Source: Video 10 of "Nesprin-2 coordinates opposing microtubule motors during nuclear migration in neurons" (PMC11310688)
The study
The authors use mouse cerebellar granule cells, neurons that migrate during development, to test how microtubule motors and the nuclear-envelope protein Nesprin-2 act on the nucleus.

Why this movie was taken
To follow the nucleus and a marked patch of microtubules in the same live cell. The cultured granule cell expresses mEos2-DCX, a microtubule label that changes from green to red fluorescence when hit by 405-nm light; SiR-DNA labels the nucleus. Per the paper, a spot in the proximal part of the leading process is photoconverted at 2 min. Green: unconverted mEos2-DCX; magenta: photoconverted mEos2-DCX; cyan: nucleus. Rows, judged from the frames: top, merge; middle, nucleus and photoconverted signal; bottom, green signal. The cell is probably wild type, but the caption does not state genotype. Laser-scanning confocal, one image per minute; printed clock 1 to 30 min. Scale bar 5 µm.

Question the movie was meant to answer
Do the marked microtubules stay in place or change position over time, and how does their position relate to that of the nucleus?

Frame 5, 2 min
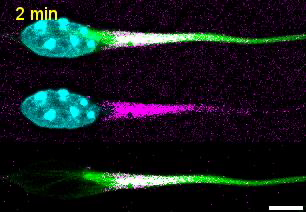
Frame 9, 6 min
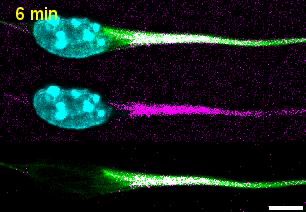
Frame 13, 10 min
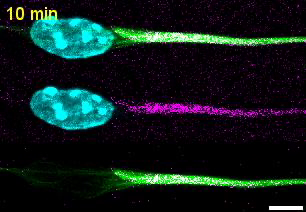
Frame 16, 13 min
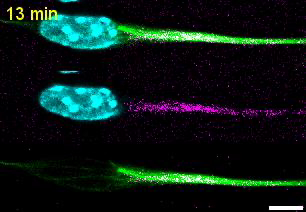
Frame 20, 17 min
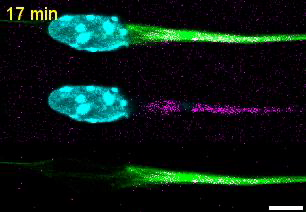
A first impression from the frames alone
Converted DCX is missing wherever faint SiR-DNA signal lies, so the patch's rear edge may be partly set by the nucleus or organelle. Seen: converted signal is absent in a dark wedge with dim SiR-DNA just ahead of the nucleus at 2-4 min, while sparse converted signal reaches closer on the other side. It is absent again in the gap that coincides with the SiR-DNA body at 16-17 min. At 29-30 min the visible patch starts about level with the SiR-DNA body. Unconverted mEos2-DCX stays bright in the 16-17 min gap. Inference: a physical object can hardly exclude converted DCX and spare unconverted DCX on the same bundle. Red signal could be lost by channel unmixing or crosstalk subtraction, or, less likely, by quenching or local bleaching. If dim SiR-DNA around the nuclear front suppresses red signal, the mark would seem to stay just ahead of the nucleus even on a still lattice. This bears directly on the main question. The bottom row has no nuclear channel yet shows the same gap at 16-17 min, so simple overlay masking is unlikely. The funnel edge is independent evidence for forward movement and is not affected.

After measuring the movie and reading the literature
Image subtraction erases the mark near nuclear dye
In this one cell the marked microtubules go dark where the nuclear dye is even faintly visible, because the authors subtracted the dye channel from the mark's channel; this explains the moving gap and the dark zone by the nucleus, but how much of the patch's apparent advance it explains cannot be settled from the movie.

First, what could not be tested: the raw red images are not available, no second cell can be examined, and no movie without SiR-DNA exists for this assay. Everything below concerns one cell.

The question was whether a photoconverted patch of DCX-labelled microtubules really keeps ahead of the moving nucleus, or only seems to because converted signal vanishes wherever SiR-DNA lies.

The disappearance is in the movie. At 16-18 min a small SiR-positive body crosses the bundle and red falls to roughly half or less of its flanks while unconverted DCX is unchanged. Over 16-30 min, body-covered pixels are dimmer in 13 of 15 frames; two are not, and later effects are weak, so 'wherever' is too strong. The gap moves with the body and the vacated site refills in a minute. Random background speckle off the microtubules is also removed under dim SiR, in 29 of 29 frames with either mask. Before any conversion, the bundle's red baseline is already missing to about 2.6 µm ahead of the nucleus. Biology does not remove noise; arithmetic does.

The paper supplies the cause: the magenta channel shown is the 561-nm channel minus the 633-nm channel. Fig. 7B plots the same gap at 16 min and a flat zero under the nucleus. The first reader's mechanism is right, and already in the Methods. What I did not find discussed is its effect on the patch's rear edge.

How large is that effect? I froze the early patch and subtracted each later frame's SiR. With visible SiR alone, the observed edge is ahead of the model in 15-26 of 27 frames, which favours real loss from behind. But the pre-conversion control shows that SiR too dim to display is also subtracted. Allowing it to remove 50 red units within 2.6 µm leaves only 4-5 of 27 frames ahead and matches the edge closely at 11-24 min. The control proves about 15-20 units, not 50. Against a strong hidden zone, red lies close to the nucleus at 3 min, and that model overshoots at 25-28 min. A mixture is most likely; subtraction alone remains possible (about 25%). Even real depletion need not be sliding, because DCX can exchange.

Seen: the gap, its travel, the missing noise and the pre-conversion dark zone. Inferred: subtraction as their cause. Untested: how much of the edge's advance it makes, and whether the plotted speeds used subtracted images. I found no centroid bias that could be assigned to subtraction. In sum, a disclosed processing artefact that makes this cell's rear edge unsafe as a measure of microtubule position, without showing that the paper's group result is wrong.

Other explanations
Rival 1, physical exclusion by the organelle: green is not dimmed and off-bundle noise is removed too; about 1%.
Rival 2, quenching or energy transfer to SiR: cannot remove off-bundle noise; the stated subtraction suffices; about 2%. Not directly tested.
Rival 3, local bleaching: the gap refills within 1 min; under 1%.
Rival 4, overlay masking or video compression: the gap is in the bottom row, which has no cyan; chroma blur could distort dim values but hardly makes a travelling hole; about 1%.
For the rear edge itself, Rival 5: real loss of converted DCX from behind, by sliding, DCX exchange or dilution with unconverted protein. For: with visible SiR alone the still-lattice edge lags in 15-26 of 27 frames. Against: the hidden-SiR model fits 11-24 min about as well. A mixture of subtraction and real loss is most likely (about 60%). Sliding and DCX exchange cannot be separated here.

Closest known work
Nearest, opened: PMC11310688, the source, which discloses the subtraction and plots the gap. Left as new: only the link between the two and the test of how far it could shape the patch's edge.
PMC4600740 (opened): SiR-Hoechst is highly nuclear-specific with measured, low cytoplasmic background. Same dye, no such subtraction in the passages read.
PMC4245908 (opened): forward microtubule movement in migrating GnRH neurons. Makes true forward movement plausible; different cell and label.
PMC6886781 (abstract only): spectral unmixing of bleed-through; same class of problem.
PMC7322130 (abstract only): background subtraction biases calcium ratios; same class of error, different assay.

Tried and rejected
My earlier reading that the observed edge outruns subtraction under all settings did not survive: adding undisplayed SiR removes the difference at 11-24 min.
The drop in SiR-free pixels at x=128-138 (186 at 4 min to 57 at 9 min, distal strip 56 to 68) is weaker than it looks: the SiR-free pixels became fewer (98 to 41) and dimmer in green (210 to 164), the crosstalk correction over-corrects in bright red (values to -17), and the strip was by then 2.1 µm from the nucleus, inside the hidden dark zone. The 0.18-0.36 of plateau in SiR-free pixels lies mostly in the same zone.
Pooled red against raw cyan: confounded by chroma leakage and often positive. Noise inside the bright nucleus: uninformative, red floor about 8. Centroid: observed 0.35 µm/min at 5-22 min; the still model gave 0.13-0.27 with subtraction and 0.17-0.25 without, so no centroid bias can be assigned. Patch front: too noisy.

